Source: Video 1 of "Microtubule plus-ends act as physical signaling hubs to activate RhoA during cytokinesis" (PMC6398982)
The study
The authors use live imaging of cultured Drosophila melanogaster S2 cells to study how microtubules and cytokinesis regulators relate to where the cleavage furrow forms during cell division.

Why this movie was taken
It is a control for the imaging method. S2 cells are only semi-adherent, so they were seeded on glass coated with concanavalin A (Con A), which makes them stick and flatten. The authors needed to check whether this coating affects cytokinesis. The cells express Tag-RFP-T-α-tubulin, which labels microtubules (shown in greyscale, single panel). No drug or RNAi treatment is mentioned. Two dividing cells are marked 1 and 2 in the first frame. Frames were taken every 4 min on a Nikon Eclipse Ti-E microscope; the printed clock (min:s) runs from 00:00 to 309:56. The file contains many repeated frames. Scale bar given as 5 µm.

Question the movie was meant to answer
How do cells on Con A-coated glass proceed through division, from the mitotic spindle to the end of cytokinesis, and what is the outcome for each marked cell?

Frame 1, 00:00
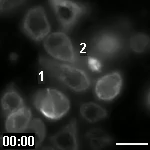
These are cultured Drosophila S2 cells, whose microtubules are reported by Tag-RFP-T-α-tubulin. In interphase, microtubules fill the cytoplasm around a nucleus that excludes tubulin, as in most neighbours here, which show dim rims around dark centres. At mitotic entry, cells rebuild this array into a bipolar spindle. After anaphase, overlapping midzone microtubules and astral microtubules help direct Rho activation at the equatorial cortex, where an actomyosin ring constricts. The ring compacts the midzone into a midbody, and the daughters stay linked by a bridge until abscission. Actomyosin and chromosomes are unlabelled, so furrowing must be inferred from cell shape and microtubules.

Con A holds these normally semi-adherent cells flat. That could oppose the rounding and inward pull a furrow needs, so the test is whether division finishes and stays finished.

Cell 2 has already concentrated its tubulin into a compact, dense spindle, probably before anaphase, though without a chromosome marker its stage is uncertain. Label 1 sits between a large, rounded cell and a dimmer, elongated neighbour, so which one it marks is unclear, and neither holds a spindle. The large cell's fibres run from a small focus at one edge toward a dense band along the opposite cortex; with no paired poles, this is probably a bundled interphase array. The elongated neighbour has an ordinary interphase array around a dark nuclear region. No furrow is visible.

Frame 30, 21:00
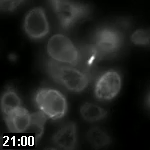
Cell 2 has gone through anaphase and compacted its central spindle into a midbody-like bundle in about 17 min. The spindle lengthens by roughly 40% by 04:27, suggesting anaphase B elongation. By 08:27 what remains is a shorter block of parallel microtubules, consistent with polar microtubules disassembling while antiparallel overlaps stay bundled. The block then narrows and brightens into a dense rod by 16:31, even though total tubulin signal falls, so the surviving polymer is being concentrated. An ingressing actomyosin ring is the likely cause, squeezing the microtubules together, though the ring and daughter outlines are not resolved. A small tubulin focus stands beyond one end at 12:27 and a faint strand joins it to the rod by 16:31; it is probably one daughter's centrosome. By 21:00 the rod has swung by about 40°, perhaps because the daughters are shifting while still linked. Con A has therefore not blocked this compaction; abscission is not shown.

The large, round cell beside label 1 has not furrowed or built a spindle. Its microtubules keep redistributing along the cortex around a darker, nucleus-like region, as expected of an interphase array. The bright spot at its edge by 21:00 may be bundles converging or a centrosome; tubulin alone cannot tell.

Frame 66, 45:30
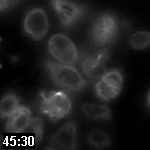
Cell 2 is now in late cytokinesis: its midbody microtubules are thinning while the daughters stay close. The rod is slimmer at 29:00, weaker by 33:04, and at 45:30 is a dim strand with a fainter portion reaching a rounded, diffusely labelled daughter. Probably the midzone bundle is losing polymer as the daughters rebuild interphase arrays. Focus also wanders between time points, so some dimming may be optical, but the in-focus frames follow the same trend. A fading microtubule bridge is not proof of abscission, because a thin membrane link would be invisible with this label.

The large, round cell keeps remodelling an interphase-like array. Its cortical bundles form a near-complete rim around the dark nuclear region at 37:29, then converge on an edge focus by 41:29. At 45:30 it has one intense focus, several weaker ones, and a less distinct nuclear region. Other cells look mottled at 41:29 and 45:30 too, so the focal plane has probably risen to cut across bundles near the cell tops. Bundles that cross or end there would look like foci, so these need not be centrosomes, and nothing shows mitotic entry. No bipolar spindle is visible.

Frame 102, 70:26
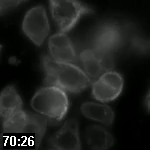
Cell 2's daughters have now lost most of their midbody microtubules. The strand stays as a thin rod through 53:57, is faint by 57:57, lingers as a short remnant until 66:01 and is barely detectable at 70:26. The focal plane also drops toward the glass at 70:26, so the last of this dimming may be optical. Beside the strand, adjoining cell bodies show diffuse tubulin, one around a dark, nucleus-like centre, consistent with return to interphase. Bridge microtubules usually disassemble before or around abscission, but a membrane link could persist unseen, so separation is still unproven.

The large, round cell has not entered mitosis. The foci seen at 45:30 are gone by 49:34, replaced by cortical bundles around a dark region. The thickest bundle then shifts around the periphery, briefly converging on an edge focus at 66:01, before a smooth rim forms. This looks like repeated remodelling of a peripheral array, perhaps by kinesin-driven sliding, which is known in interphase S2 cells; changing focus could contribute. No spindle or furrow is visible.

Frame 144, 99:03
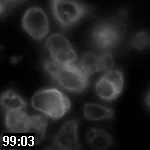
Cell 2's daughters keep a short midbody remnant between them until at least 82:30, about 66 min after the rod first formed, so some bridge microtubules outlast the start of their return to interphase. The remnant is faint at 74:26, distinct at 78:26 and 82:30, a trace at 86:59 and no longer seen from 90:59 to 99:03. It lies exactly where two dim cells meet, each with tubulin around a dark nuclear region, which strengthens the case that these are the daughters. They stay side by side without visibly merging and neither forms a new spindle. This supports completed furrowing on Con A, though a membrane bridge would be unseen.

The large, round cell stays in interphase-like remodelling. Its thick bundle forms a smooth arc through 78:26, splits into overlapping strands at 82:30, and is a broken arc by 90:59. At 99:03 the arc lies inside the cell edge with labelled cytoplasm beyond it, so at least some of the "cortical" bundle may instead wrap the nucleus. Motor-driven sliding could move these bundles, but focus also shifts.

A neighbour shows two nucleus-like regions divided by a tubulin-rich band. The band appeared at about 33:04 to 37:29 inside one continuous outline, without a spindle, so a binucleate or lobed-nucleus cell is likelier than a recent division.

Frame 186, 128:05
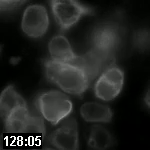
The large, round cell is still remodelling an interphase-like array, with no spindle or furrow after 128 min. Its thick microtubule bundle follows the rim facing the elongated neighbour at 103:31 and 107:31, then breaks into straighter segments meeting at corners by 111:32. The heaviest bundle lies along the opposite rim by 115:35, and by 128:05 the bundles form an angular outline with a pointed vertex and a hooked end. Bends and corners that change between 4-min samples suggest bundles under force, probably motors sliding or buckling them within a confined cell, though polymer turnover or cell rotation could also reposition them. The pointed foci come and go, so they are poor evidence for maturing centrosomes.

Cell 2's probable daughters remain as two dim neighbours through 120:05, with no spindle or midbody returning; they are too blurred to judge at 128:05.

The neighbour with two nucleus-like regions keeps its dividing tubulin band, which thickens into a dense wedge between the two regions around 111:32 to 120:05 and thins again by 128:05. That changing shape within one smooth outline fits internal bundles between two nuclei or lobes better than a fixed border between pressed cells.

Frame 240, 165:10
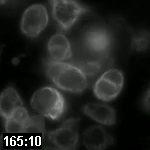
The large, round cell remains in interphase-like remodelling, with no spindle or furrow by 165 min. Its tubulin gathers into a patchy cap along one side at 132:09, then reads as smooth rim bundles at 140:37 and 144:37. Those bundles meet at a sharp corner at 157:05, and by 165:10 a fibrous crescent fills one side, with a dark, nucleus-like region pushed against the other. The recurring cap suggests an off-centre nucleus with most microtubules packed into the remaining cytoplasm. Motor-driven sliding or cell rotation could then alternate cap and rim, though a shifting focal plane could contribute.

The neighbour with two nucleus-like regions keeps its partition inside one smooth outer rim. A smaller neighbour, whose dark interior has looked two-lobed since the start, shows its own cross-band again, straightest from about 140:37, without a spindle being seen. Such bands alone therefore do not show recent division; overlap or internal bundles could produce them.

One of cell 2's probable daughters still has an outline around a dark, nucleus-like region at 132:09 and 136:36. After that both are mostly blurred, with only faint outlines at 148:41 and 165:10, too little to add to their outcome.

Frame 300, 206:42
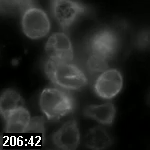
The large, round cell still shows interphase-like cycling of its microtubules, with no spindle or furrow by 206 min. Its crescent spreads into a rim by 169:37, packs into a patchy cap at 177:38, crosses the cell as a broad band at 186:12, then returns to cap and rim. By 206:42 the outline is angular, with bright corners and a dense wedge beside the dark, nucleus-like region. Because the band is gone by 190:12 and no separating poles appear, it is unlikely to be a central spindle. Rotation of an off-centre nucleus with its surrounding bundles, driven by motors, would explain the alternation, though focus may exaggerate it.

The elongated neighbour changes too: a bent bundle crosses its dark region at 202:41 and becomes a short, dense bar at 206:42. The peripheral array persists, so a bundle over the nucleus is as plausible as early spindle assembly.

The two-compartment neighbour's partition fades within a continuous rim, and the smaller neighbour's cross-band bends and breaks up. Both fit internal bundles better than pressed cell borders. Cell 2's outcome gains no new evidence.

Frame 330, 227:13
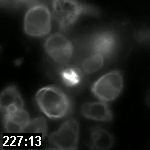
The elongated neighbour has entered mitosis and built a spindle within about 20 min. The bar seen at 206:42 was probably an early sign of this: by 210:42 a bright focus with fanning fibres has replaced it, with a weaker focus across the dark nuclear region. By 214:46 three tubulin-rich foci ring that region. By 219:13 two have become intense asters on opposite sides, while the third stays small and the peripheral array is nearly gone. This fits prophase: maturing centrosomes recruit γ-tubulin and nucleate more microtubules, as interphase polymer disassembles.

At 223:13 the asters still flank a dark gap, but by 227:13 dense microtubules fill it. Nuclear envelope breakdown probably fell between these samples, letting microtubules reach the chromosomes. The third focus fades by 223:13; it may have clustered into a pole, a known S2 behaviour, or left focus. Signal saturation hides the poles, and no anaphase or furrow is visible yet. Label 1 lies beside this cell, and the marked cells are dividing ones, so this is probably cell 1.

The large, round cell keeps its peripheral array around a dark nuclear region, so it remains interphase-like.

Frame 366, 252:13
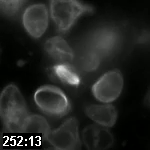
The mitotic neighbour, probably cell 1, has settled into a bipolar spindle and has probably just begun anaphase. Its uneven microtubule mass sharpens by 231:17 into a spindle tapering to two poles, with lengthwise fibres resolved at 235:43. The spindle then changes little in length through 247:47, consistent with prometaphase to metaphase, when the checkpoint holds anaphase until kinetochores are attached. No separate third pole persists, which fits the extra focus having clustered into a pole, though it could have left focus.

By 252:13 the spindle is about a third longer, with its tubulin now strongest toward the ends. Within one 4-min sample, this suggests anaphase B: motors sliding antiparallel midzone microtubules apart while kinetochore fibres shorten. It comes 25 to 29 min after the inferred nuclear envelope breakdown, near the roughly 35 min that S2 spindles hold steady before elongating in other Con A-flattened cells [PMC3080273]. Chromosomes are unlabelled and focus varies, so anaphase onset is inferred. No furrow or compacted midzone is visible yet.

The large, round cell still shifts its rim bundles between arc and oval around a dark region, without mitotic entry.

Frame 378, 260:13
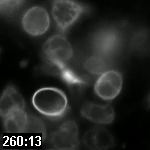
The mitotic neighbour, probably cell 1, is now in late anaphase to early cytokinesis, which strengthens the inference that anaphase had begun at 252:13. By 256:13 its two asters lie further apart and have become small and weak, leaving a dense block of lengthwise microtubules midway between them. The dark gaps between block and asters are probably where the unlabelled chromosomes lie, with kinetochore fibres shortened or gone; total tubulin signal also drops by about a fifth. What remains fits a central spindle, whose antiparallel overlaps are kept bundled by proteins such as Feo (PRC1) and the kinesin-6 Pavarotti.

By 260:13 that block has become a narrower, intense bundle with tapering arms toward both prospective daughters, and distinct asters are no longer seen. Rapid ingression of an actomyosin ring, gathering the midzone toward a midbody, is the likely cause. The cell edges are not resolved, so furrow depth is uncertain, but the sequence resembles cell 2's.

The large, round cell's arc becomes a thin, complete rim around its dark interior, still interphase-like; refocusing may contribute.

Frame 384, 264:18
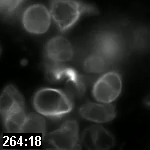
The dividing neighbour, probably cell 1, is still in cytokinesis, but its midzone microtubules have bent into an arch instead of tightening along a straight axis. The thick, intense part of the bundle now curves and ends in splayed fibres beside a dimly labelled region, probably one daughter. A weaker bridge links its other end to a small bright focus, which could be a daughter's centrosome or the bundle's other end. Within one 4-min sample, the daughters have probably swung or been pushed toward each other, buckling microtubules still anchored in both; cell 2's rod also changed angle at a similar stage. Uneven ring constriction or an out-of-plane tilt could contribute. The bundle is not yet a slim rod, and with cell edges unlabelled neither completed ingression nor furrow regression can be claimed.

The large, round cell again pulls its rim to a point. A faint inner strand separates the dark, round region from a labelled wedge, supporting an off-centre nucleus in an interphase-like cell.

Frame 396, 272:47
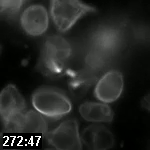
The dividing neighbour, probably cell 1, has reached the midbody stage, with its two daughters now rebuilding separate microtubule arrays. By 268:47 the arch has given way to a short midzone block whose fibres fan over a dark, nucleus-like region in one daughter, while the other holds its own focus and a spray of microtubules. By 272:47 the block is an isolated short rod, with a tubulin-rich focus in each daughter beside it. This favours near-complete ingression over furrow regression: the ring has probably squeezed the antiparallel overlaps into a midbody while the flanking polymer disassembled.

The small focus at 264:18 was therefore probably a daughter's centrosome. In one daughter the focus shifts from well inside the cell to the side facing the midbody. In mammalian epithelial lines centrioles approach the bridge only occasionally, depending on the line, and abscission does not seem to require it [PMC2893098]; rotation or refocusing could also explain the shift here. The gaps in label do not prove abscission.

The large, round cell keeps its interphase-like rim, now strongest along the side away from the dividing cell.

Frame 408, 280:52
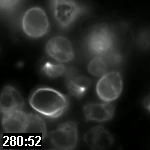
The neighbour's two daughters have moved their centrosome-like foci away from the division site, each now organizing a clear aster. The foci lie near the midbody at 272:47, are further apart at 276:47, and are almost twice their original distance apart by 280:52, on opposite far sides with fibres fanning back through each cell. The approach toward the midbody was therefore transient. Dynein pulling from the cortex or rotation of the daughters could drive the separation. Interphase S2 centrosomes are known to nucleate few microtubules, so such strong asters probably mean mitotic pericentriolar material has not yet been shed.

The midbody rod weakens from 268:47 to 276:47, when it is still distinct, and is missing at 280:52. Its microtubules may have disassembled quickly, but the focal plane has also risen between these samples, so the rod may only have left focus, and abscission remains unproven. The two daughters remain apart, with no sign of furrow regression.

The large, round cell keeps an interphase-like rim, with overlapping strands at one corner.

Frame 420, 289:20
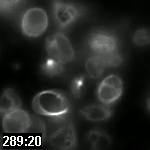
The neighbour's two daughters stay apart and keep strong asters about 30 min after their midzone was compacted, so their centrosomes have not yet settled into the weakly nucleating interphase state. In one daughter the aster becomes a rounder, denser focus with few resolved fibres. In the other, the focus moves inward by 285:20 and sends short fibres in several directions by 289:20. The foci end slightly closer together than at 280:52, so their separation has stopped, and cell rotation or dynein pulling could account for the shift.

The midbody rod has now been missing for three samples, as expected if its microtubules have disassembled. The daughters may still lie in another focal plane, and abscission remains unproven. No furrow regression is visible.

The large, round cell's bundles now form an oval ring inside the cell, with labelled cytoplasm beyond it on several sides, while the heaviest bundle still runs along one cell edge. Part of the "rim" therefore probably wraps the nucleus, as suggested at 99:03, and part lines the cortex. This cell shows no mitotic entry.

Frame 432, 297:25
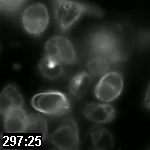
In one of the neighbour's daughters a nucleus has probably re-formed beside the centrosome. Its focus stays intense but sends fibres along one side of a dark region at 293:20, and by 297:25 it sits against that region, now edged by a faint tubulin rim, as expected where an interphase nucleus excludes tubulin. In its sister the aster spreads from a compact focus at 289:20 into a dimmer fan by 297:25. Shedding of pericentriolar material would weaken nucleation in this way, but the aster tilting or moving out of focus would look the same, and one change of shape cannot tell them apart. The midbody rod has not returned and neither daughter shows furrow regression, though a membrane bridge would be unseen.

The large, round cell's inner ring becomes a nearly round rim, then a heavy outer bundle near the cell edge with a thinner strand inside it. Bundles thus run both around the nucleus and along the cortex, perhaps exchanging as motors slide them. The cell remains interphase-like.

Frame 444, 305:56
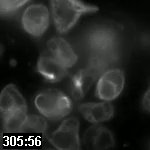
The neighbour's daughters still hold strong microtubule foci about 45 min after their midzone was compacted, and one focus is travelling around the nucleus-like region. In that daughter it passes from the side facing the adjoining cell, along the flank by 301:56, to the opposite side by 305:56, with its fibres trailing behind and finally lying as a bundle along the cell edge. Centrioles of dividing mammalian epithelial cells often move along the nuclear envelope during cytokinesis [PMC2893098]. Dynein at the nuclear envelope or cortex could pull a centrosome this way, microtubules pushing from behind could drive it, or the whole cell could be rotating.

The sister's array is a diffuse fan at 301:56 but a compact aster again by 305:56, so its earlier dimming is better explained by defocus or tilt than by lasting loss of nucleation. The midbody rod stays absent even though the focal plane has come back near the level at which it was last seen, which favours disassembly of its microtubules. The daughters remain apart, though abscission remains unproven.

The large, round cell's rim breaks into arcs at opposite ends, with a labelled wedge beside its dark region. It shows no spindle and still looks like an interphase cell remodelling its bundles.

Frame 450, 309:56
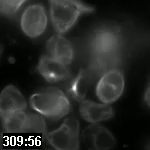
The neighbour's daughters end the movie lying apart, each still with a strong microtubule focus about 50 min after midzone compaction. In the daughter whose focus had been travelling, movement has nearly stopped. Its edge bundle is gone, leaving a compact focus beside the dark, nucleus-like region, so those fibres have disassembled, redistributed or left focus. In its sister, the aster has become a tapered crescent along a dark region, which suggests microtubules bending around a re-formed nucleus, although that nucleus is unlabelled. The two foci are now about 40% closer than at 280:52, because each centrosome has shifted within its own cell; no midbody bundle returns between them.

The large, round cell still has shifting peripheral bundles and no spindle, so over the whole movie it is not one of the dividing cells. The neighbour on the other side of label 1 did divide, and it is probably the marked cell 1.

The two divisions followed here, cell 2's and the neighbour's, both compacted a midzone into a midbody without visible furrow regression. Con A therefore appears to permit cytokinesis through that stage, but tubulin alone cannot prove abscission.

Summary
S2 cells divide by replacing their interphase microtubule array with a bipolar spindle, then bundling midzone microtubules that the furrow gathers into a midbody. Tubulin shows two such divisions; ring, chromosomes and membrane are unlabelled.

Cell 2 began with a spindle (00:00), which elongated by 04:27 and became a dense midzone rod by 16:31. The rod thinned, but a short remnant stayed between two dim, interphase-like cells, probably its daughters, until 82:30. It was gone by 90:59.

The elongated neighbour formed two strong asters by 219:13, a spindle by 227:13 and probably began anaphase by 252:13. Its midzone compacted by 260:13, buckled at 264:18, and was a short midbody rod at 272:47, missing from 280:52. Its daughters remained apart with strong asters to 309:56.

A large, round cell only remodelled its bundles and never divided. Label 1 lies between it and the neighbour, so the marked dividing cell 1 is probably the neighbour.

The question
The movie answers this partly. On Con A, both followed cells passed from spindle through anaphase elongation to a midbody-like rod, about 16 min after the first frame in cell 2 and about 20 min after inferred anaphase onset in the neighbour. Key frames are 00:00 to 16:31 for cell 2 and 252:13 to 272:47 for the neighbour.

Neither visibly regressed: cell 2's probable daughters were two cells at 99:03, and the neighbour's were apart at 309:56. Cell 2's later fate is less certain because its daughters blurred. If label 1 marks the neighbour, both marked cells divided. Another study of Con A-flattened S2 cells limited imaging to about 2 h after flattening because longer exposure can begin to interfere with cytokinesis [PMC3080273]. The neighbour compacted its midbody more than 4 h into this movie, so any such interference did not stop it. Abscission is unproven, and without uncoated cells, subtle Con A effects on furrowing cannot be excluded.

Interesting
1. The neighbour's daughters kept strong asters for about 50 min after midzone compaction, and one focus first approached the midbody, then moved away and later travelled around the nuclear region. This could mean slow loss of pericentriolar material, with dynein moving centrosomes. Persistence is fairly certain; the cause is a guess. Image γ-tubulin and Centrosomin with a nuclear marker, with and without dynein RNAi.

2. Midbody microtubules lasted at least 66 min in cell 2 but were last seen about 17 min after compaction in the neighbour. Bridge disassembly may vary between cells, or the rod moved out of focus, though it stayed absent when the focal plane returned. My confidence is moderate for the difference, low for its cause. Take z-stacks with tubulin, a membrane marker and the septin Peanut in many cells; photoactivating GFP in one daughter would test cytoplasmic continuity.

3. The large non-dividing cell alternated between microtubule rims, caps and angular bundles for five hours. Kinesin-1 sliding or rotation of an off-centre nucleus could explain this. Some changes coincide with focal shifts shared by other cells, notably the mottled, many-focus views, but bundle movement between similar planes remains clear. High tubulin expression might promote bundling. Photoconvert tubulin and label the nucleus in z-stacks, deplete kinesin-1, and compare expression levels.

